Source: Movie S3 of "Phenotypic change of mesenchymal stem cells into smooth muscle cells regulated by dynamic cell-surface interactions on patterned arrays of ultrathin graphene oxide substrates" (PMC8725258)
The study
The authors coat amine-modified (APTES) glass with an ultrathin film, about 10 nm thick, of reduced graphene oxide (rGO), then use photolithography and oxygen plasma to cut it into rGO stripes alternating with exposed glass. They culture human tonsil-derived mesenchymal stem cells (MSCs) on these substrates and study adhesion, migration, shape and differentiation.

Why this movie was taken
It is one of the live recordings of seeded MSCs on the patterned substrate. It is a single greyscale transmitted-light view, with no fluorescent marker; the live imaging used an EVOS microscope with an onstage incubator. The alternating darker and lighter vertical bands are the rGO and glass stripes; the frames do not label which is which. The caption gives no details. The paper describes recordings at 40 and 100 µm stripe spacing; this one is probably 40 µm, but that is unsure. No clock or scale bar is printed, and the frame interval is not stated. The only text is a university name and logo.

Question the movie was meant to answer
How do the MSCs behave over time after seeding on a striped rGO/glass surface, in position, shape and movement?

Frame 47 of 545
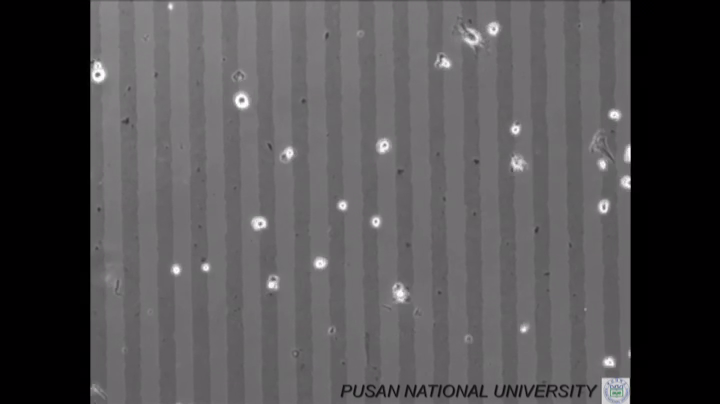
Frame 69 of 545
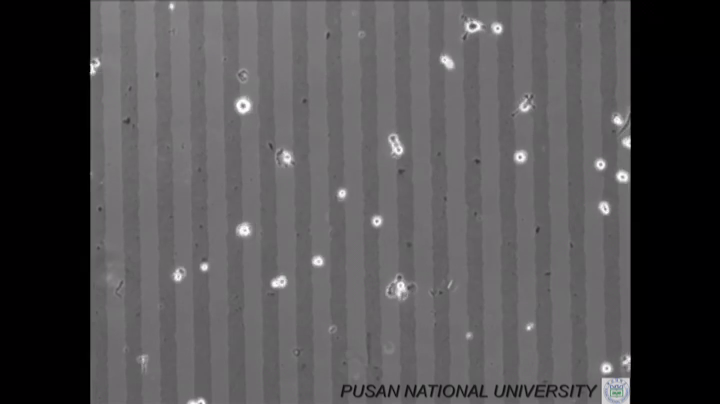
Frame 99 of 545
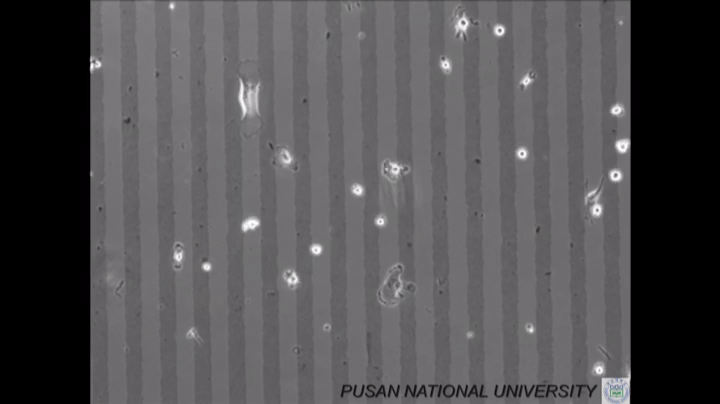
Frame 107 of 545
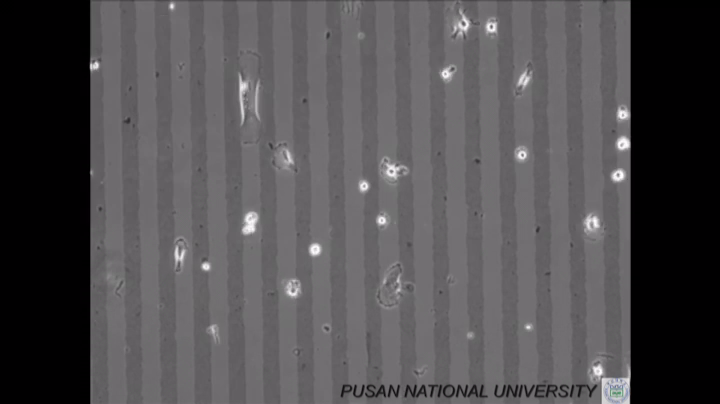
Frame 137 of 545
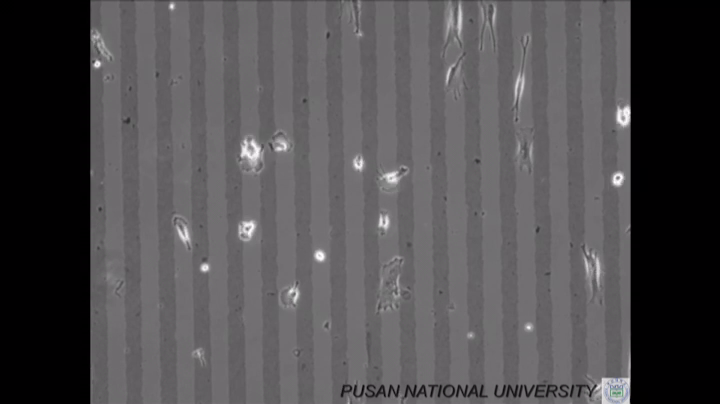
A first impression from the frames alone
A second faint crawler seems to cross stripes, reverse and then settle. The notes followed only one early crawler. A low-contrast triangular body at lower left appears to shift rightward over about two stripe pairs up to around frame 109, arcing upward, then turns back and downward and settles near the lower edge, where a small body remains. If it is one object, stripe-crossing was not unique to one cell, and a loosely guided, flat, motile state may precede or coexist with banded spindles. Identity between sampled frames is inferred.

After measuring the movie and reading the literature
The stripe-crossing "crawler" looks like rigid debris
A faint body that seems to crawl across the stripes and turn back is one object, but it keeps the same two-pronged outline while it slides and rotates, so it is more likely a loose particle than a stem cell ignoring the pattern, although what pushes it was not found.

What could not be shown comes first. Nothing in the movie tells whether this body is alive, and the force that moves it was not found. If a general flow carried it, other objects should have moved too. They did not: of 163 other tracks, 21 moved more than 12 pixels, and none went right by more than 13 while this body went 118. Its motion is also persistent, not Brownian.

The path itself is real. Only about 201 of 545 frames are distinct, and one body can be followed through all of them from frame 48 to 189. It enters at the left edge, travels right and up over about 3.5 stripe pairs until frame 112, turns back left and down, and rests from about frame 166 to 234. The field shifts by about one pixel.

It does not behave like a spreading stem cell. It is a T with two parallel prongs. After rotation and shift, 40 of 41 frames in its moving period match one template at r 0.95 or more, with the lowest at 0.945; at rest the match falls to 0.91 at worst. Four spreading cells in the same movie gave medians of 0.78 to 0.86. A crawling cell usually trails its tail. Here the prongs trail in 4 of 34 steps and lead in 12, and on the way back they never trail in 15 steps, so the body reverses without turning round. It rests without spreading on the lighter band, which Fig 2c labels glass. From about frame 238 it moves again while a cell process touches it.

Movie S2, the only other movie with cells, holds one similar object: a V-shaped particle that drifts, rotates and reverses. It matches its template at r 0.94 or more in 16 of 20 frames, and at 0.80 to 0.89 in four.

The simplest reading is a loose rigid particle, at about 82%. A small motile cell or crawling fragment of fixed shape remains possible, at about 13%, because of the persistence and the lack of shared drift. A stem cell crossing the stripes is unlikely, at about 4%.

The paper says single motile cells stayed on glass. This one body is not good evidence against that. The paper's five figures were opened, and the body was not recognised in them; the supplement's still images could not be displayed. The nearest paper opened, PMC6233481, notes persisting dead-cell debris in tracking data. The earlier 'first crawler' was not measured and is not judged.

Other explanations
(1) Living flat MSC crossing stripes (first reader): about 4%. For: persistent path with reversal. Against: fixed outline, no spreading, no polarity.
(2) Small fixed-shape motile cell, crawling cell fragment, leukocyte or contaminant: about 13%. For: persistence and absence of shared drift. Against: prongs trail in only 4 of 34 steps, reversal without turning, and about 70 frames of stillness until a cell touches it. Not excluded.
(3) Several bodies mistaken for one: below 1%; same shape in every distinct frame.
(4) Stage shift: below 1%; about 1 px.

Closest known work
PMC6233481 (opened, passages): nearest. Phase-contrast tracking data whose annotations recognise dead-cell debris persisting in sequences. Same: non-living objects in a tracked field. Differs: no patterned surface and no report in those passages of rigid debris moving.
PMC8725258 (source, opened): same movie; reports MSC confinement to glass, not this body.
PMC6189709 (opened, passages): cell migration on graphene oxide patterns; no debris in the passages returned.
PMC7377449 (opening in search result only): Dictyostelium keeps almost only to glass stripes.
Left as new: nothing of biological weight, only this particular particle track.

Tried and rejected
Joined-up different bodies: rejected. Stage drift: rejected. Pure Brownian motion: rejected. Field-wide flow shared by other objects: not supported. A noisy pixel-based prong angle was replaced by template angles; the conclusion held. A first automatic Movie S2 track jumped to static debris and was discarded; hand-seeded positions replaced it. The earlier 'first crawler' appears by eye to change outline near frames 39-46; its rigidity was not measured and it is not reclassified. Real-unit speed is not given: no clock or scale bar.

